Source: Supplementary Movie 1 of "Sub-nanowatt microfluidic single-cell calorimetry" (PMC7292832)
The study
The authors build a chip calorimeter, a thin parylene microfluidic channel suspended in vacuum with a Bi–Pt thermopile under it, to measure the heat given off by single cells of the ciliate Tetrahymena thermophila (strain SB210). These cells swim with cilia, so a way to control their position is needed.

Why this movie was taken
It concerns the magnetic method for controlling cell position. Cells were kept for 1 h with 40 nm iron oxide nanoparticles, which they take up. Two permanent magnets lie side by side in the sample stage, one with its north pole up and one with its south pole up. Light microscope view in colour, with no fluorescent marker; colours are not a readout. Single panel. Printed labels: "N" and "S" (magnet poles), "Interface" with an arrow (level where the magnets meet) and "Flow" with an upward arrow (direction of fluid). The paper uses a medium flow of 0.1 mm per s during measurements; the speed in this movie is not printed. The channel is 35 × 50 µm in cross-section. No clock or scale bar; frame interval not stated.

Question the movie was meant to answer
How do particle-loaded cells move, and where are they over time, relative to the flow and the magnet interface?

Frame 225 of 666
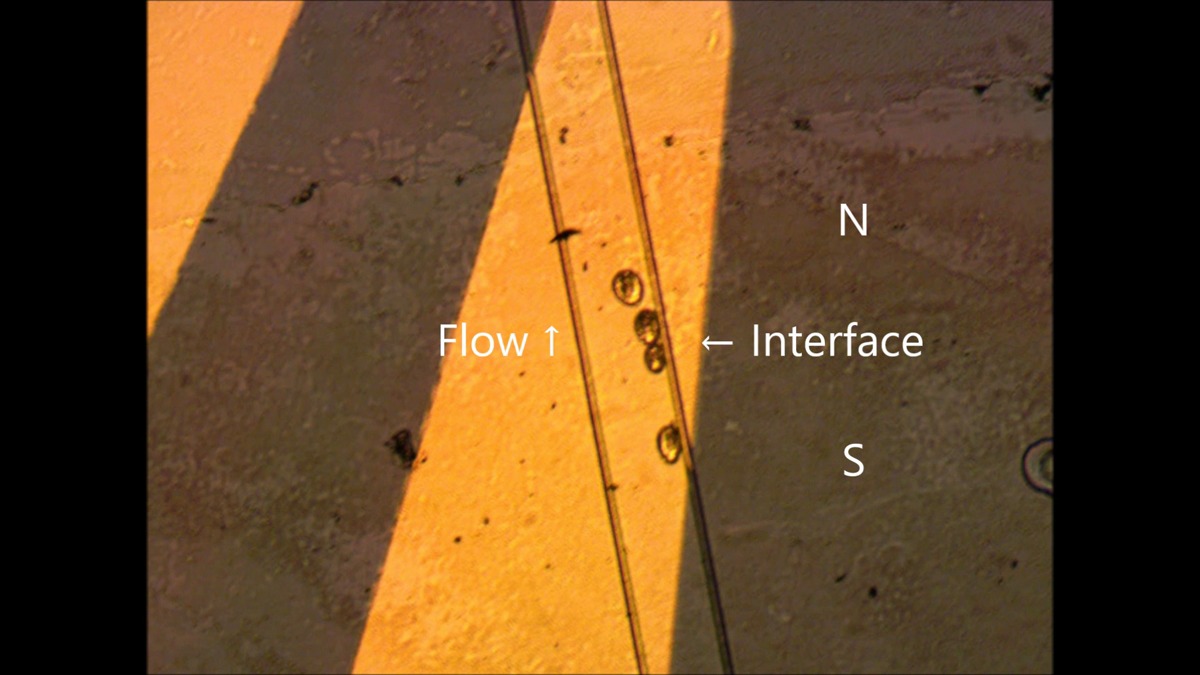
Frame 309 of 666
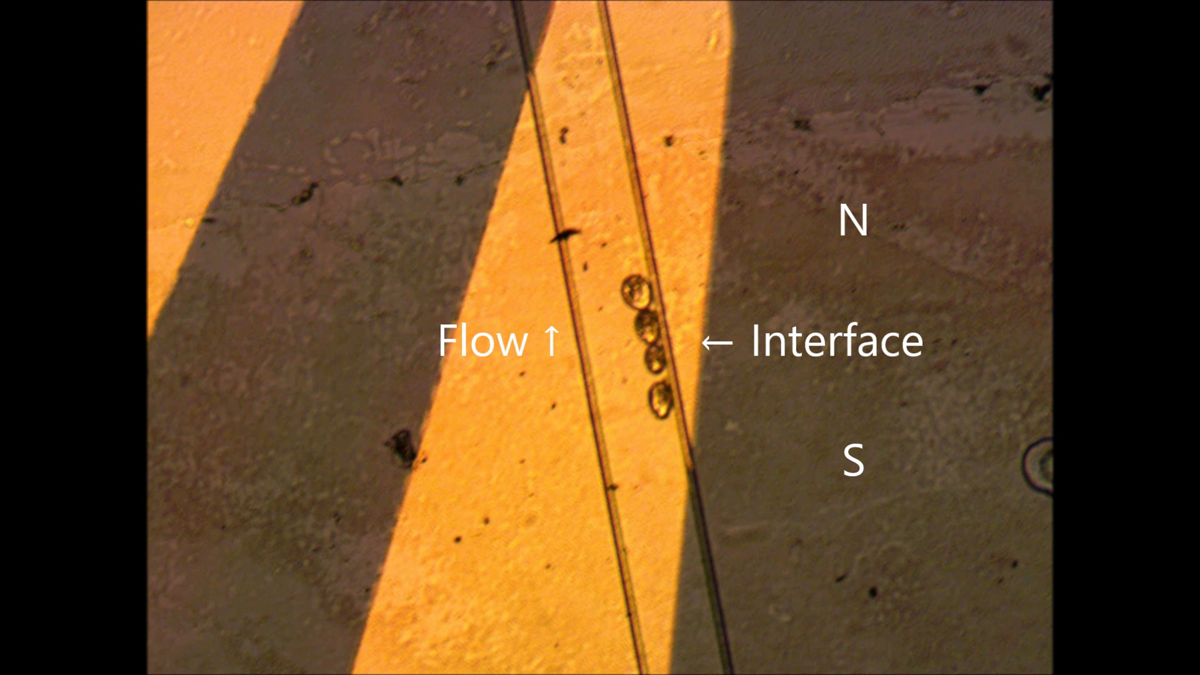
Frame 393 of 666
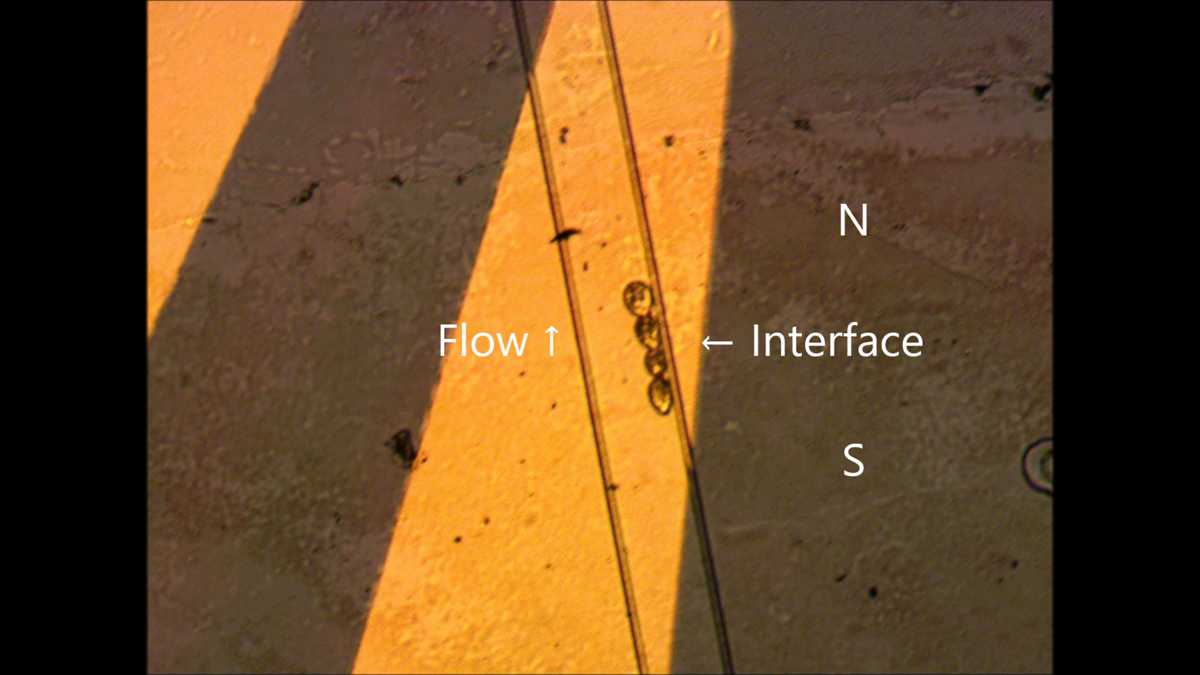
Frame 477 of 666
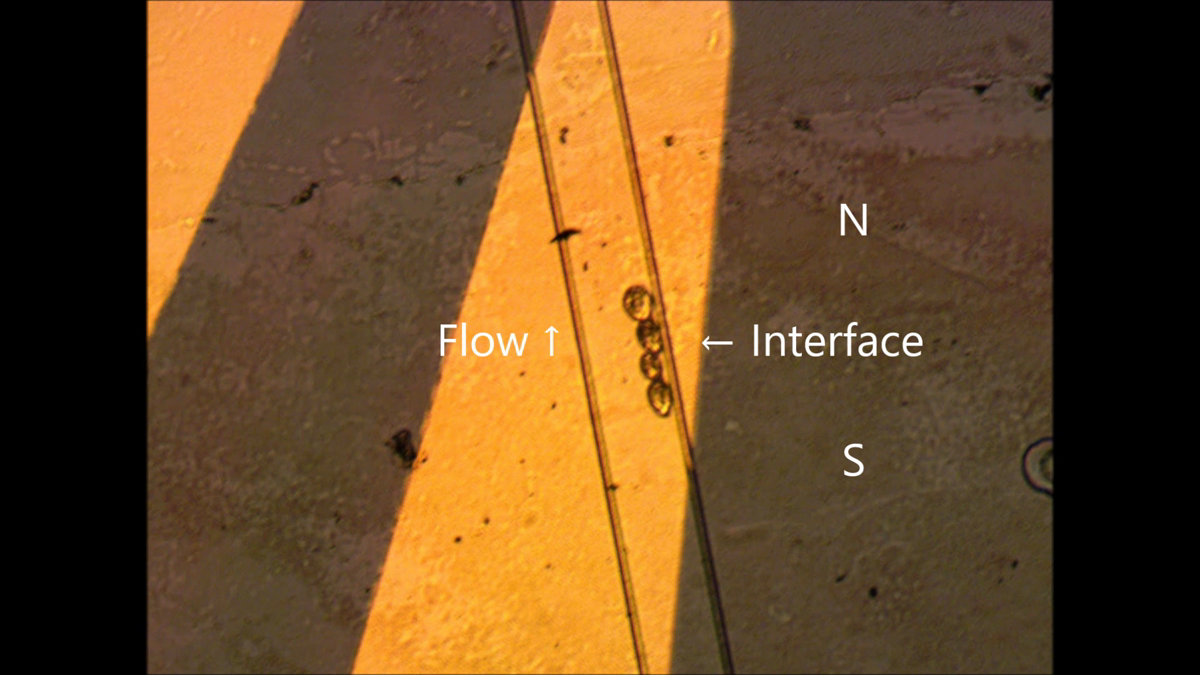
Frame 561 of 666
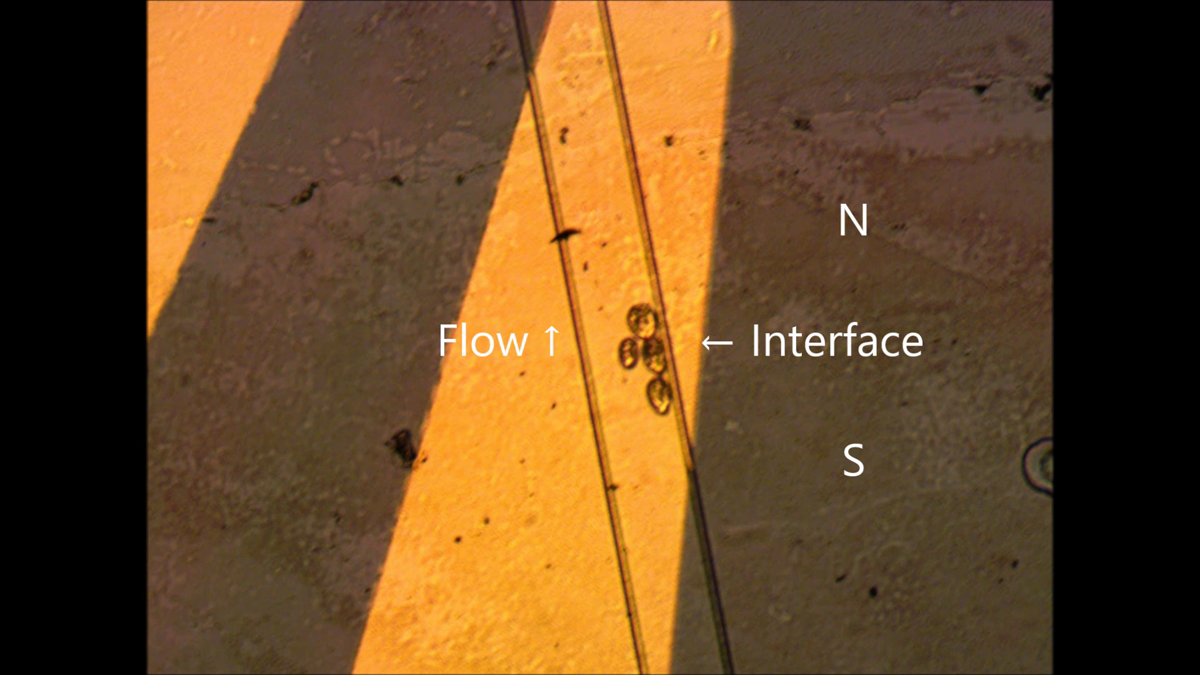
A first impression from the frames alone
The most downstream cell ratchets toward the interface by slow outward easing and larger inward steps, at roughly even spacing. Seen in sampled frames: the third cell is farthest from the interface at 246-265, then eases outward by about a fifth of its length to local maxima near 341, 436 and 530. An inward step follows each one (by 284, 360, 454-473 and 549), and the step after 530 is the largest. The maxima are about 95 frames apart. Outward easing goes with a slight shift off the side wall, and inward steps with a return toward it. The leader and fourth cell do not share the outward phases, and the notes report tracers at a steady pace, so a pump pulse is a poor explanation. Inference: a slow rise into faster fluid then a fall back, stepwise compaction as neighbours make room, or a rhythmic change in ciliary thrust. Caution: there are only three intervals, sampled about every 19 frames, and the excursions are small, so periodicity may be chance.

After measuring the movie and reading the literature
Magnetically held cell rocks as its row tightens
In one row of four iron-fed Tetrahymena held by magnets in a stream, the most downstream cell slipped a little downstream and moved back by more in three of six tracked swings, while the row tightened; the other three swings gained almost nothing, and neither a true rhythm nor a cause is shown.

The cause is not settled: the movie has no immobilised cell, no depth information, no visible cilia and only one row, and the tests for a rhythm disagree.

What is seen. Four Tetrahymena loaded with iron oxide are held along a channel wall near the junction of two magnets. The most downstream cell was followed in every decoded frame. After it arrived it made six out-and-back swings of 7-10 px outward, against about 0.8 px of noise and a cell length of 42 px. In three of six it returned by much more than it had slipped, gaining 8.8, 11.4 and 21.6 px. In the other three the net change was 0.1, -1.8 and 1.7 px. So the ratchet is real but short, and ends near frame 553. The outward part is mostly not slow, as the first reader thought; its main rise takes 8-12 frames.

The neighbour. In the three gaining swings the adjacent cell hardly moved outward (less than 3 px) and a gap opened; it then moved inward with the lee cell by 4.4, 14.9 and 21.2 px. In two later swings it shared the outward motion too. No lead of one over the other is resolved. A smaller cell left the line from about frame 465, before the largest gain, so tightening of the row accounts for at least part of the net progress.

The flow. Of four outward phases examined for tracers, only one could be tested: one particle kept its speed (6.01 against 6.06 px per frame) and one ran faster (6.67 against 5.98). Inward step two shows no large pulse. A flow change is unlikely, because the neighbour stayed put, but is not excluded.

Rhythm. The largest maxima are 98, 100, 88 and 104 frames apart, more even than most random surrogates (p about 0.001-0.02). Against this, autocorrelation is ordinary (p = 0.47), a fixed threshold gives p = 0.22, and a further maximum at 569 breaks the series.

Reading, inferred: a cell that is held but not immobilised changes thrust or posture at times, slips, and is pulled or swims back, gaining only while the row can shorten. Passive settling of the row is a serious rival. Of two single trapped cells in the other movies, one was still and one shifted once.

The paper says trapped cells are not moved by the flow and plots no positions. Wall-altered ciliary thrust and swimming against flow are already known in ciliates. What remains is a modest description of residual motion in one magnetic trap.

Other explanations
1. Passive compaction and contact mechanics (neighbours shift, lee cell settles): about 25%. For: the biggest gain follows cell 2 leaving the line; gain stops when the clump is tight; motion is near-simultaneous with cell 1. Against: gaps open in the three large swings before the return.

2. Change in flow: about 10%. For: 1 tracer in the outward window 401-439 ran 6.67 px/frame against 5.98 outside. Against: the other tracer in that window 6.01 against 6.06; cell 1 stayed within 3 px; the tracks overlapping inward steps show no large pulse (6.11 versus 6.65, 6.14 versus 6.42; steps 2 only have an outside comparison). The outward windows 331-343, 519-531 and 623-633 had no usable tracer: 1 of 4 tested. Not excluded.

3. True periodic cycle (ciliary rhythm or wall-shear oscillation): about 10%. For: four intervals with CV 0.06-0.07, p 0.001-0.02. Against: autocorrelation p = 0.47; fixed-threshold CV p = 0.22; maximum at 569; one cell.

4. Rolling of an off-centre iron load: about 3%. Against: inner texture keeps its orientation.

5. Tracking or stage artefact: about 2%. Against: small slow fleck drift; gaps visible by eye. Area and width drops in the inward phase may be clipping by wall and overlap and are not used.

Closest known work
Nearest opened: PMC6284593 (passages): ciliates slide on walls because cilia touching the wall stall and thrust becomes asymmetric. Same: wall contact alters ciliary motion (P. caudatum; compared with T. pyriformis). Differs: no magnets, no row, no rocking in the passages read.
PMC8622496 (passages): T. pyriformis gathers on walls; its introduction cites Tetrahymena swimming against external flow. That makes upstream motion of a wall cell ordinary. Differs: no trap.
PMC9135748 (opening passages): oscillatory upstream motion of droplets in a channel. Differs: artificial swimmer, no magnets.
PMC7292832 (source, opened): same movie, trapping only.
Seen as abstract only: PMC6668461 (oscillatory rheotaxis of E. coli), PMC8531007 (helical swimming of Tetrahymena).
What is left as new: only the description of residual out-and-back motion of one lee cell in one magnet-held row. The source's ref 39 on magnetic control of Tetrahymena was not found, so novelty is not fully checked.

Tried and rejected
Watershed centroids fail when cells pile up (in places from about 463, badly after 515), so the edge of cell 3 and templates for cells 1, 2 and 4 were used. Brightness and sharpness as height proxies: weak. Texture recurrence for rolling: none. Autocorrelation: negative (p = 0.47). Interval test finds a synthetic 96-frame oscillation (p = 0.0037), but it scans thresholds and rests on four intervals. Cell 3 leading cell 1, stated in my first version, is withdrawn: 0.83 against 0.84 is no resolved lag. "Flow pulse excluded" is withdrawn: only 1 of 4 outward windows had tracers, with one track of two about 12% faster. No clock or scale bar, so units are frames and pixels.

